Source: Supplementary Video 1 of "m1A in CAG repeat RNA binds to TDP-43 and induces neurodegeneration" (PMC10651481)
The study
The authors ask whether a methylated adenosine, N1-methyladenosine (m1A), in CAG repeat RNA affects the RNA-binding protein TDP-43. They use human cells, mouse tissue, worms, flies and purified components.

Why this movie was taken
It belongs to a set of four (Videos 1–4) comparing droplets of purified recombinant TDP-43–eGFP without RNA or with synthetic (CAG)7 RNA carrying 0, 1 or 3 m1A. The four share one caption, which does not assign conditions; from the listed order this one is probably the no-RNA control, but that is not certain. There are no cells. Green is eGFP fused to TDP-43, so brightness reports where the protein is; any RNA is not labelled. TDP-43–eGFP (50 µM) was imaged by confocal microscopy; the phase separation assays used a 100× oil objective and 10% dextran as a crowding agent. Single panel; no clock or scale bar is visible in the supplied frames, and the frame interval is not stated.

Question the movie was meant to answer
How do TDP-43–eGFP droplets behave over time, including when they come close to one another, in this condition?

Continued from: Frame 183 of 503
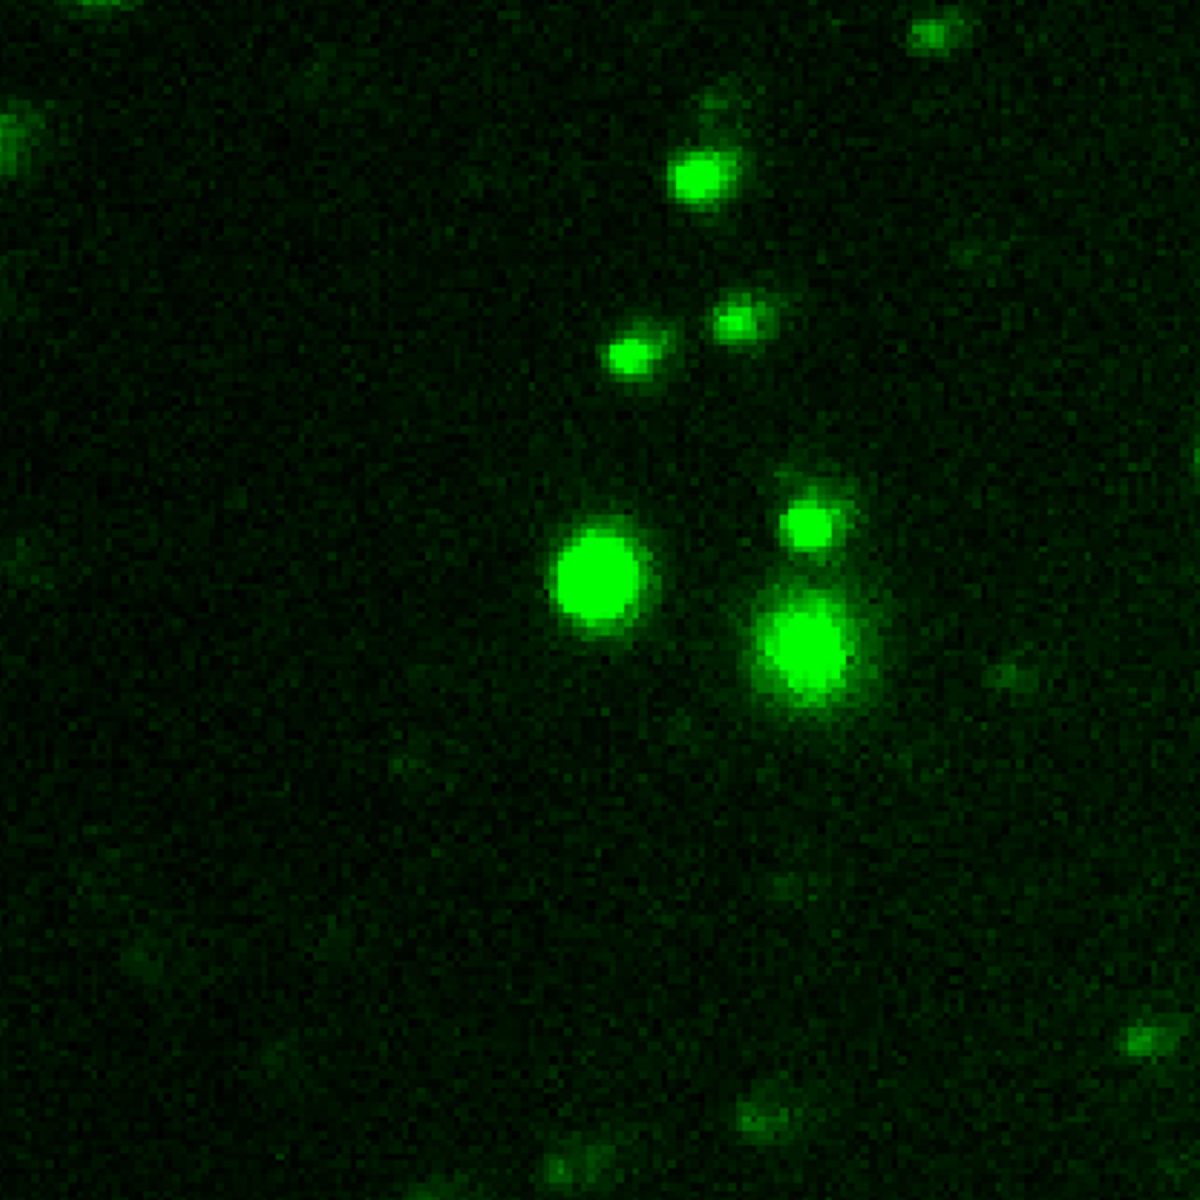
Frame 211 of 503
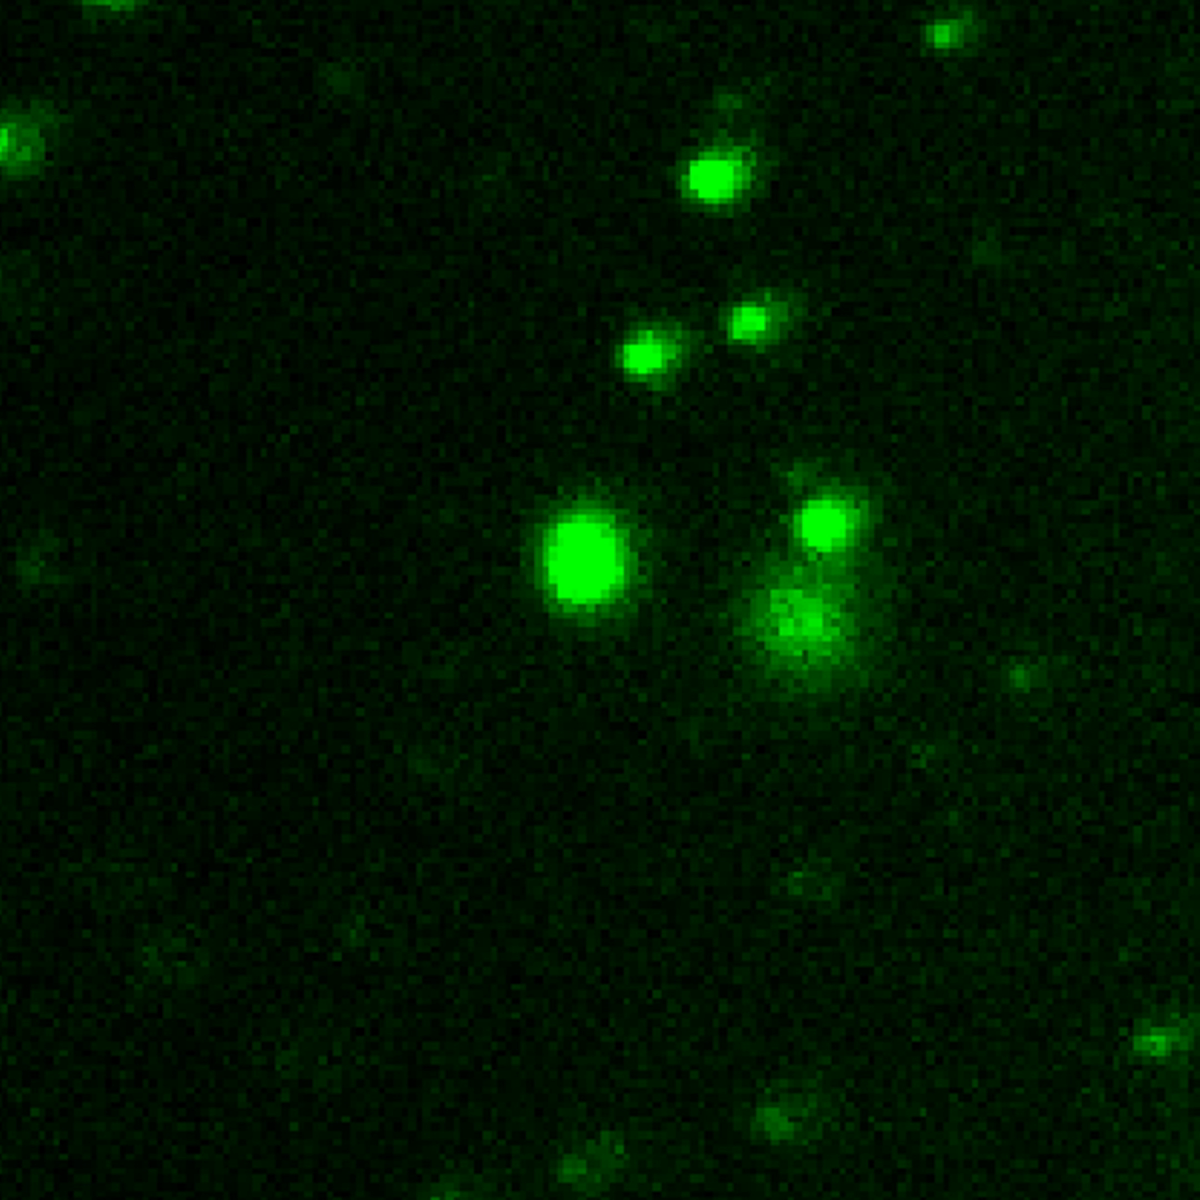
The larger suspended TDP-43–eGFP droplet moves well out of focus while drifting toward its anchored neighbour. Most of its dimming comes in the first half of the interval, then it stays faint without shrinking, and its neighbour remains sharp. Dissolution should make it smaller, and a whole-stage focus shift should blur both, so vertical movement fits best. If the compact droplets sit on the coverslip, it has probably risen above them.

Allowing for shared drift, its centre-to-centre distance to that neighbour falls by nearly a fifth, and their signals now overlap at the edges. This overlap is not evidence of contact: droplets at different heights can overlap in projection. The neighbour's core looks slightly fuller, but stray light from the halo could add to it; so small a change gives no clear sign of protein transfer.

The smaller mobile droplet stays bright and moves away from this anchored droplet, leaving its spacing from the larger one almost unchanged. The two mobile droplets move differently at first, then more alike, so shared flow remains possible but unproven. There is still no fusion.

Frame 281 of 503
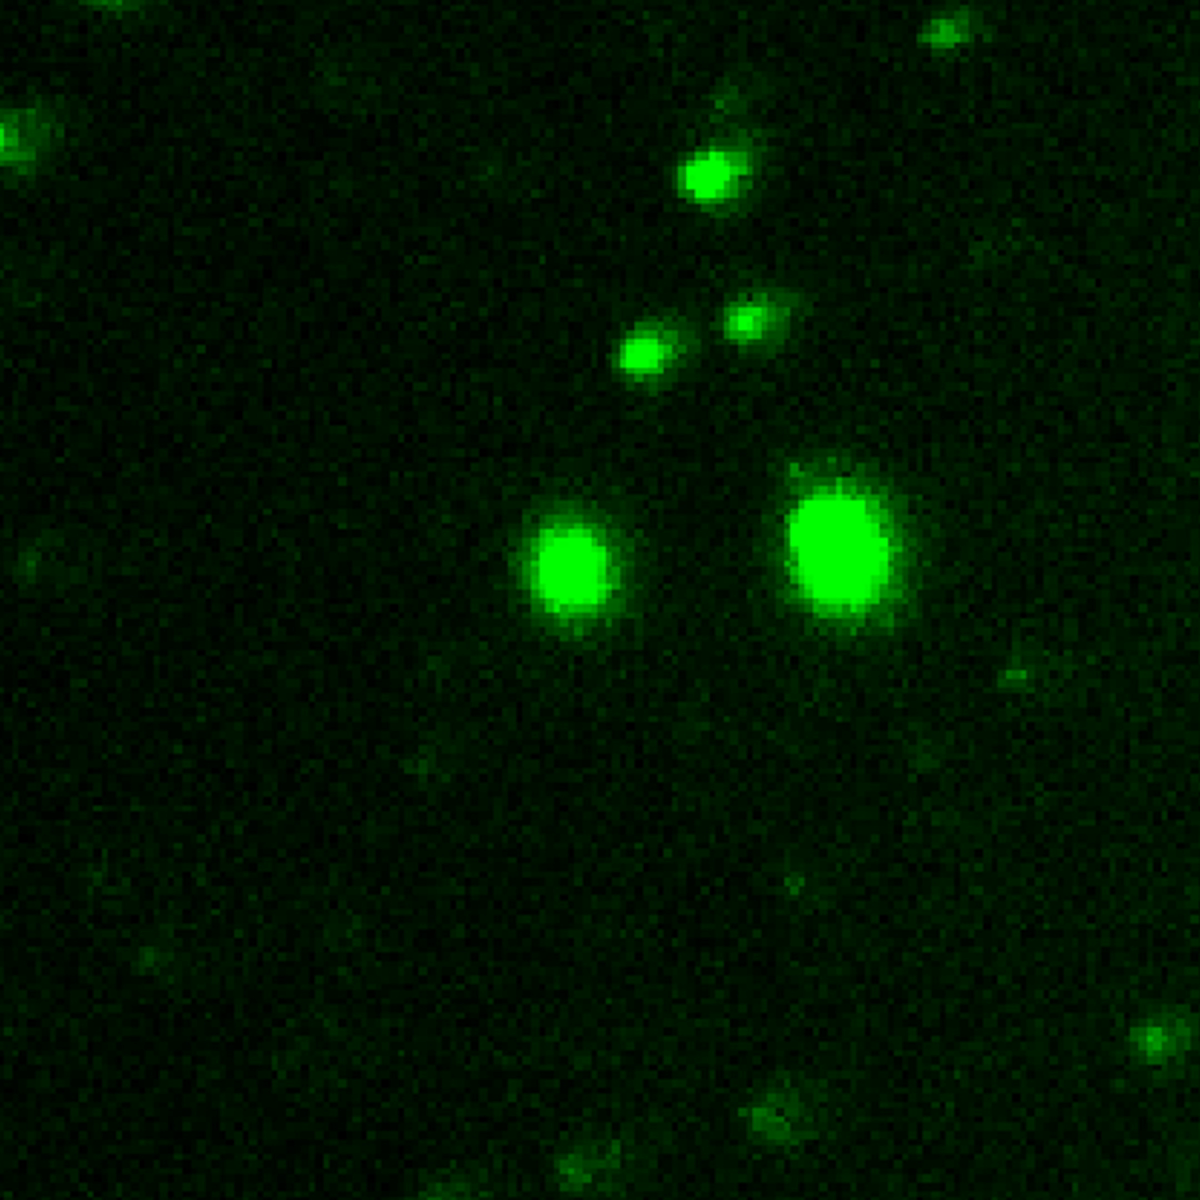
The larger suspended TDP-43–eGFP droplet and its anchored neighbour coalesce, the first direct sign that this dense phase can flow. The suspended droplet first brightens and closes in, probably returning to its neighbour's focal height. Their edges then meet at a narrow waist, which fills from one exposure to the next to leave one pear-shaped body that smooths into a broad oval.

Surface tension probably drives this: the weak, multivalent contacts between TDP-43 molecules break and re-form, letting protein flow into the neck and reduce surface area. Overlap in projection could explain the first contact, but hardly the lasting loss of the waist, although clipped brightness could hide an internal boundary. Joining is quick compared with the long approach, while rounding is still incomplete, with the body roughly a quarter longer than wide, perhaps because of viscosity or surface attachment.

In the earlier near misses the two centres stayed at least about a fifth farther apart than in the last exposure before joining, so those passes probably never brought the droplets into contact and give no sign of resistance to fusion. The smaller mobile droplet and the close anchored pair remain separate. If this is the no-RNA control, TDP-43 behaves as a liquid without RNA.

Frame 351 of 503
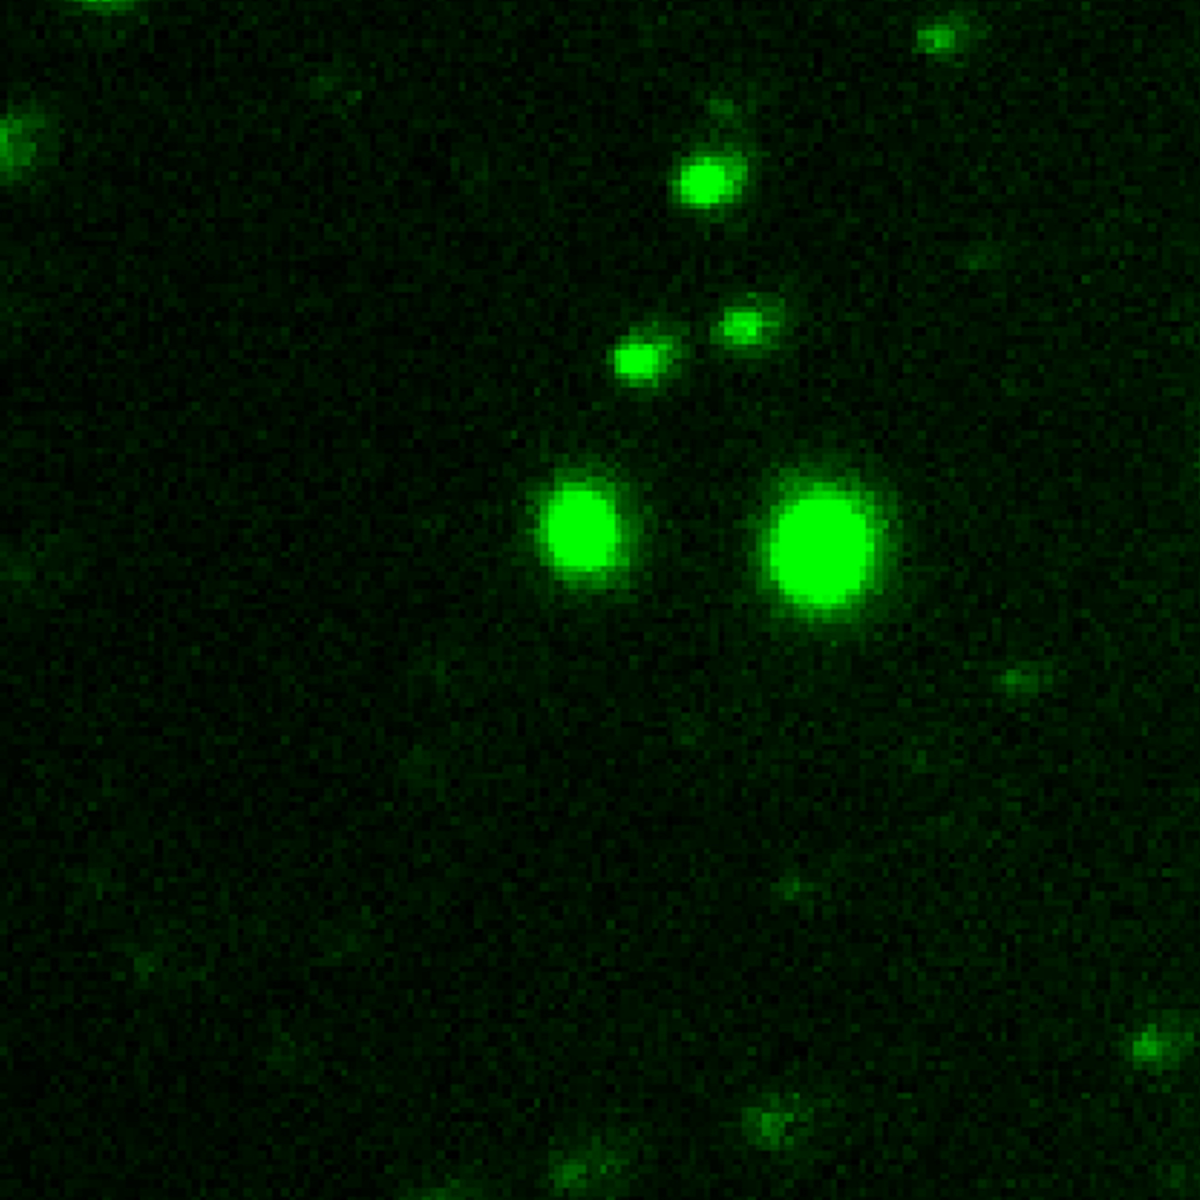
The coalesced TDP-43–eGFP body continues to relax toward a compact droplet, strengthening the case for a flowing dense phase. Its outline is still clearly elongated early on, then broadens across its short axis and ends close to round, with no trace of the former waist. Surface tension acting on a viscous protein network explains this best, although the broader core partly reflects clipped brightness. The slight remaining ovality may be optical, because the unfused mobile droplet looks similarly stretched.

The merged droplet also wanders back and forth relative to the anchored droplets. This weakens my suggestion that surface attachment slowed rounding: the compact partner was probably held only loosely, or came free during fusion.

The smaller mobile droplet fades to a hazy disc and recovers while the others stay bright, so it has probably made a brief excursion from focus. It then moves toward the close anchored pair and modestly toward the merged droplet, but a dark gap remains around it and no second fusion occurs.

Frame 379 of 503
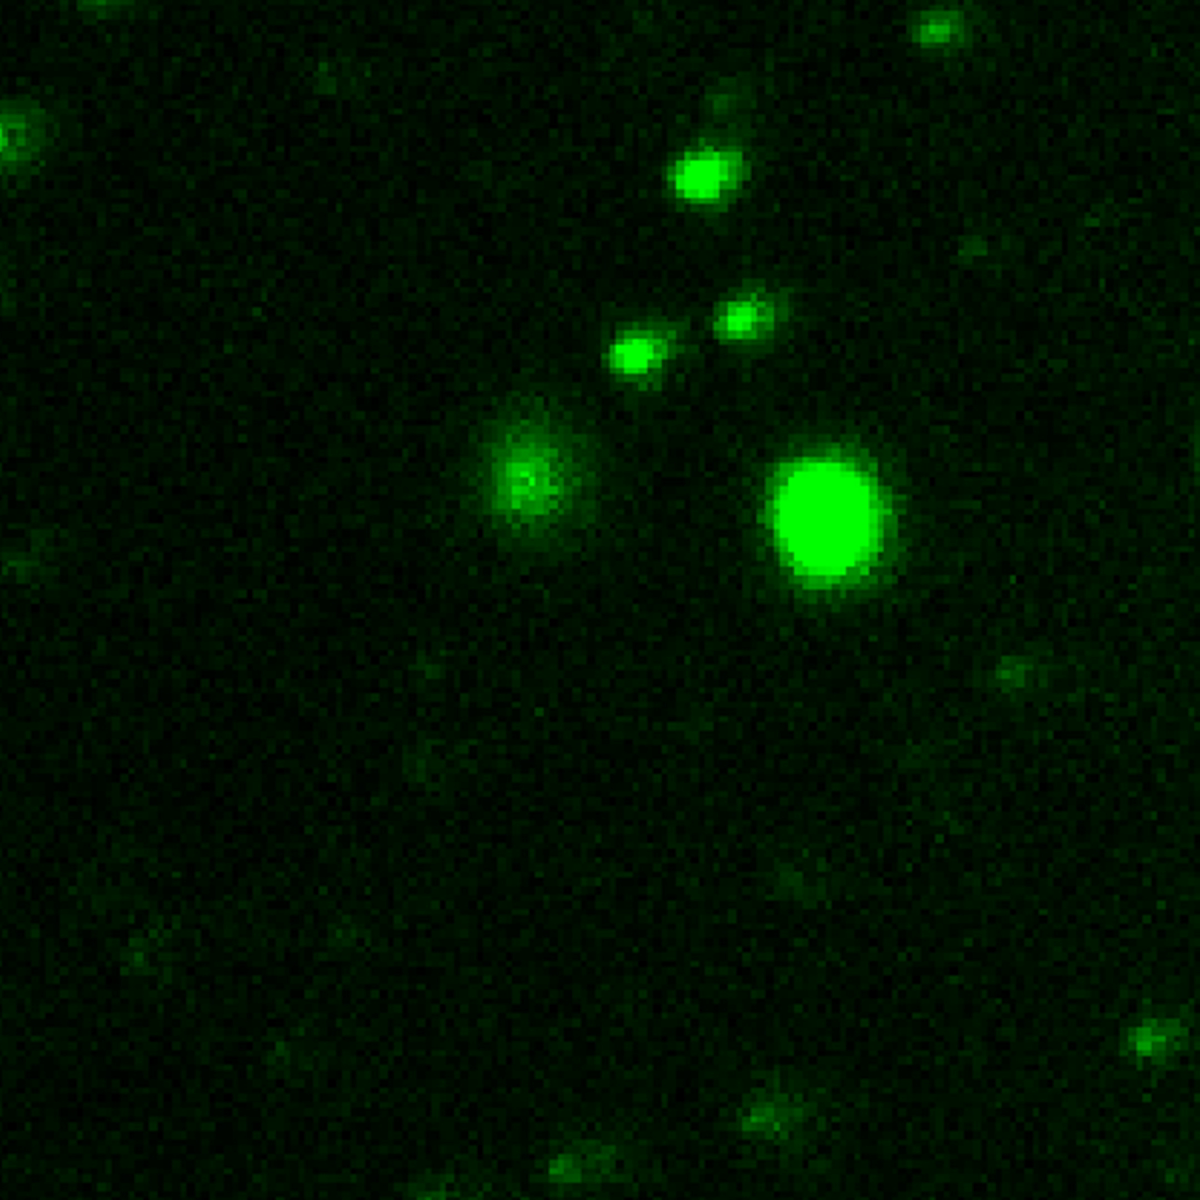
The smaller suspended TDP-43–eGFP droplet diffuses away from the merged one and out of the focal plane, so the recent approach does not lead to a second fusion. Nearly all of its sideways step and dimming come in the first half of the interval. It then holds its place among the anchored droplets and brightens slightly. Its centre-to-centre distance from the merged droplet grows by about a quarter, while it ends about a tenth nearer the close anchored pair. The broad, faint disc does not shrink and the other droplets stay sharp, so vertical movement explains the fading better than dissolution or whole-field defocus.

The merged droplet moves less than half as far, also toward the pair. Its larger size can account for only part of this: it is roughly a third wider, and since drag rises with radius, thermal steps should be only slightly shorter. Contact with the coverslip probably slows it as well, although one interval is weak evidence. It keeps its size and near-round shape, so relaxation is probably almost complete. It shows no visible gain while the smaller droplet fades, which gives no support for ripening between them. The anchored pair still does not merge, as expected without contact.

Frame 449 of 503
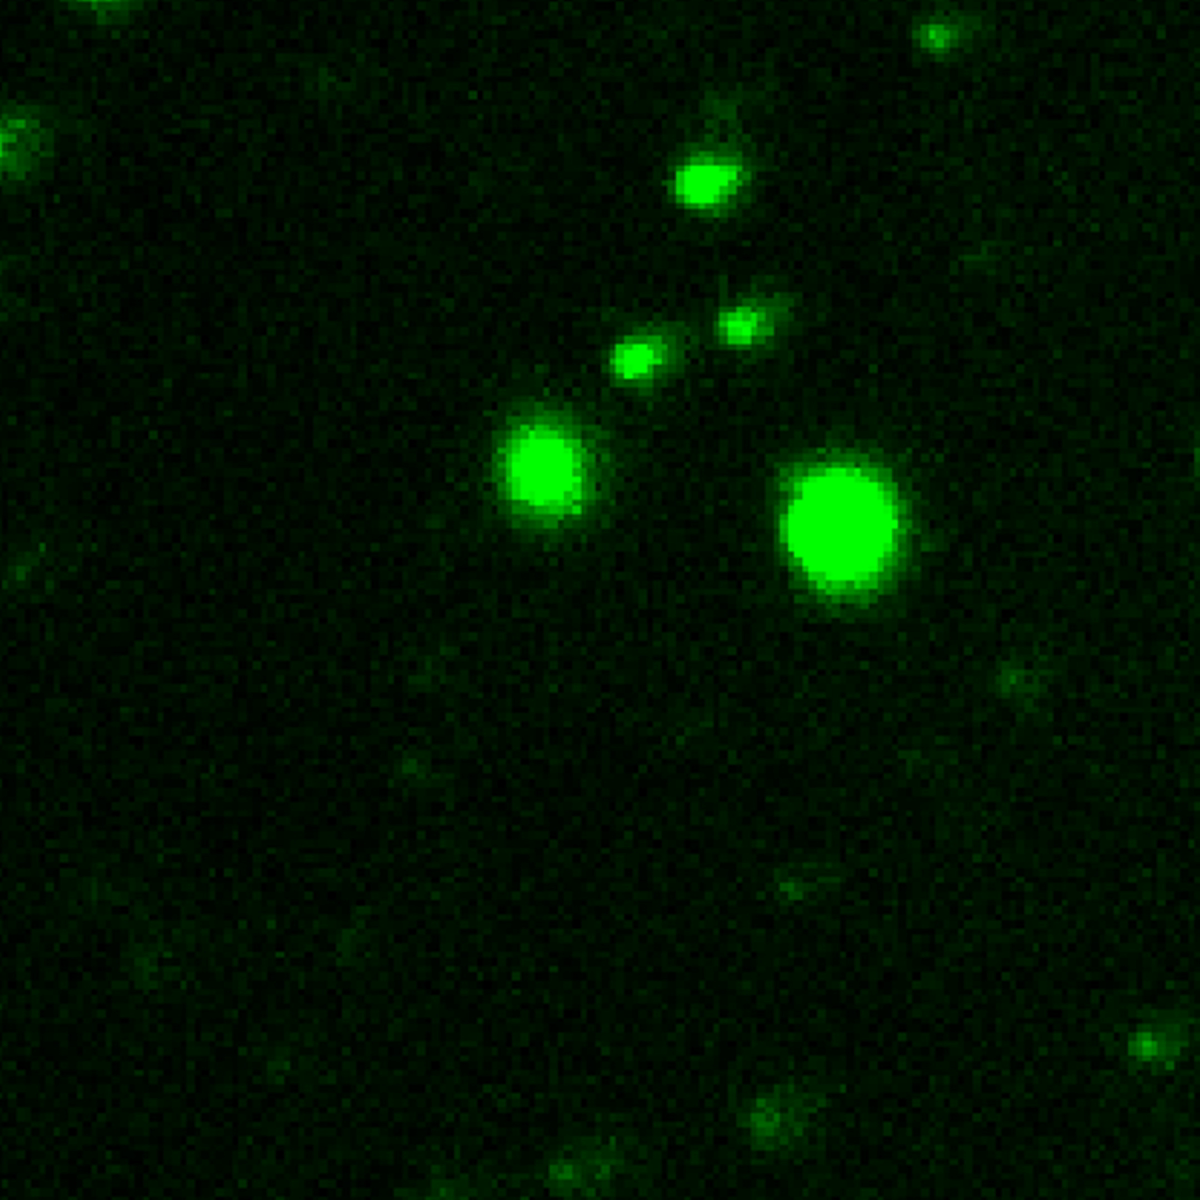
The smaller suspended TDP-43–eGFP droplet returns toward the focal plane, which strengthens the case that its earlier fading was vertical movement, not dissolution. Its faint disc regains a bright core and a tighter edge with no merger to supply protein, and it gets there unevenly, brightening, dimming partway through and brightening again, as expected for a thermal walk in depth. The merged droplet stays about the same size, so there is again no sign of protein moving between them.

The smaller droplet also moves closer to the nearer anchored droplet of the pair, mostly early on, cutting their centre-to-centre distance by a little over a tenth. A dark gap remains, so their ability to fuse is untested. The merged droplet moves slightly away from the pair and keeps its nearly round shape, so relaxation has probably finished. The two mobile droplets end about as far apart as they began, with no second fusion and no evidence of attraction.

